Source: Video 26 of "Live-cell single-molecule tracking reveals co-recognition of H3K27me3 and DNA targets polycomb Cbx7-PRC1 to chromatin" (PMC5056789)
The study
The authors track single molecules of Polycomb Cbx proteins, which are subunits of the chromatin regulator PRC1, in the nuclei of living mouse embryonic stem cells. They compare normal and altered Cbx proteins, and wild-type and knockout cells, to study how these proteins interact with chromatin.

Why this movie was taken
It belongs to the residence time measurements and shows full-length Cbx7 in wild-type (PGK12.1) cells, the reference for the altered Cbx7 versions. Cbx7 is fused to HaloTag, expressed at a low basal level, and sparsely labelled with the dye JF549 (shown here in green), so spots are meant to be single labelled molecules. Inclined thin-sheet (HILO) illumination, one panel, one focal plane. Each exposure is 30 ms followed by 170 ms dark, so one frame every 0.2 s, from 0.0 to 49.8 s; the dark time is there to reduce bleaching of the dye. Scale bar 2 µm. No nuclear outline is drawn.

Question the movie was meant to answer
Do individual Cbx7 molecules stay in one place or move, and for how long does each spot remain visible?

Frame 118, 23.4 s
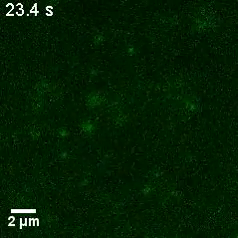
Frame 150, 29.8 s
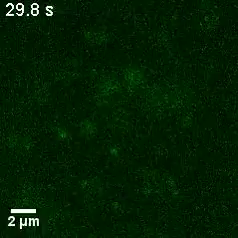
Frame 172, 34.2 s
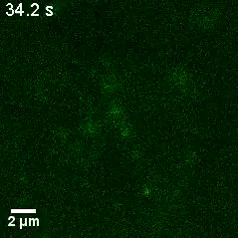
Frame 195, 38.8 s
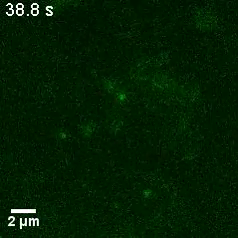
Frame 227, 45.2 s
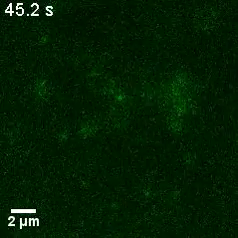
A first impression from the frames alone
The newcomer above the centre may have held for about 20 s instead of 3 s, beside the later long engagement. Seen: a compact Cbx7 spot is sharp at 25.6 s and broader at 27.0 s. In the close-ups, a blurred signal then recurs within roughly 0.2-0.3 µm of that place at 28.4, 29.8, 32.6, 34.0, 34.2, 38.4, 38.8, 39.8, 41.2, 42.6, 44.0 and 45.2 s. It is ambiguous at 31.2 and 35.4 s and has no separate counterpart by 46.8 s. The notes ended this hold near 28.8 s and called the later blur probably mobile. Inference: one Cbx7 may have stayed bound out of focus, or one small region may have been refilled. The second long hold (36.4-49.8 s) would then have begun about 1.4 µm from an occupied site, possibly in one Polycomb-rich domain. If so, tracking that stops at blur would cut long residences short.

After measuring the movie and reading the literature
Bound Polycomb molecule stayed put while blurring
In one cell, one labelled Cbx7 spot apparently sat at one place for about 22 seconds but was sharp for only the first 3 to 4, so counting it as gone when it blurred would shorten its apparent stay.

This is one event in one cell. No depth measurement, domain marker or raw-data tracking was possible, so binding and its cause of blur stay inferred.

The first reader suspected that a Cbx7 molecule, thought to have left after about 3 s, had merely blurred. The pixels support that. Light appears in one step at frame 126 and vanishes in one step at frame 234, 21.6 s later. Only 1 of 108 frames falls below a level that 0 of 116 empty frames reach. Across the hold, total light within 8 px stays near 2,480-3,050 while the centre falls two- to threefold and the width doubles from 0.20 to 0.42 µm; single frames are nearly as broad as the average. A fixed emitter leaving focus would look like this.

The weak point is frames 147-183, when roaming molecules cross the site. A fit with a separate visitor still finds the site in 39 of 44 frames from 140 to 183, with no gap above 2 frames; nearby control points give at most 9 of 44. The light dips about 14% late in this stretch, so a quick swap is unlikely but not excluded.

Why it left focus is open. Three other spots sharpen together near frames 77-90, and two of them blur again afterwards, so focus does shift in this nucleus. But those two barely change when our spot blurs, and their summed light is not conserved as ours is.

The later long hold lies 1.33 µm away. A random point has a 29-47% chance of being that close to some fixed spot, so a shared Polycomb domain gains no support.

The consequence for dwell times is weaker than first suggested. A simple detector loses the spot after 20-27 frames at every threshold tried, but the break coincides with the roaming traffic, and at a low threshold the track resumes for 75 frames. An imperfect screen flags similar holds in 2 of 5 other movies, uninspected, and misses this site.

The source paper takes dwell time as spot lifetime, discards drifting stacks by eye and corrects bleaching with bulk H2A. Its residence figures and their supplements show summary curves, not such events. The error itself is in print: CTCF work says axial drift mimics unbinding, and later PRC1 tracking corrects for chromatin leaving focus. What remains new is one measured Cbx7 example; it cannot give the size of any bias in the published 7.3 s.

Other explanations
1. Swap or refilling by another molecule at 147-183: about 0.10. For: roaming signals cross the site; 5 of 44 frames are low; light dips about 14% at 173-187. Against: longest gap 2 frames, same light level before and after, single-step ends.
2. Confined mobile molecule smeared within each 30 ms exposure: about 0.08. For: stable broad disc; centre scatter. Against: begins sharp and widens gradually at near-constant light. Not excluded without a second plane.
3. Traffic, noise or compression: about 0.02. Grid points have median longest run 1 frame, 90th percentile 9; 8 of 702 reach 108 frames, this site among them and the others mostly beside visible fixed spots.
Separate claim, site and neighbour in one Polycomb-rich domain: about 0.1. A random point has a 0.29-0.47 chance of lying within 1.33 µm of a fixed spot; no marker.

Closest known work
Nearest: PMC5446243 (opened), CTCF in mouse ES cells with JF549: axial drift can carry a single molecule gradually out of focus, which appears as unbinding; near-out-of-focus molecules split one trajectory into several; an H2B correction is used. Same error; differs only in protein. Left as new: one measured Cbx7 example in this movie.
PMC7873255 (opened): PRC1 subunit RING1B in mouse ES cells; H2B correction covers bleaching and chromatin diffusing out of focus; holds up to and beyond 100 s. So long PRC1 holds are known too.
PMC10643137 (opened): 3D tracking over 4 µm, NuRD bound about a minute or more; the technical remedy.
PMC5970213 (opened): same imaging protocol for PcG proteins; defocalization correction for diffusing fractions, while dwell times in the passages read come from track length corrected for bleaching.

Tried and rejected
Free-background single-Gaussian fits failed under traffic (sigma at limit, frames 146-181); replaced by radial sums and a site-plus-visitor fit. Shared domain: spacing is ordinary. Whole-field drift as sole cause: B and D hardly change then. Blur alone ending the track: confounded by traffic. Splices: no duplicate frames found; only frame 18 is dark, outside the event. Counts of long plateaus (30, 3, 8, 12, 46, 45 in Videos 26, 27, 28, 29, 32, 33) are not a genotype comparison: one movie each, labelling and field unequal.

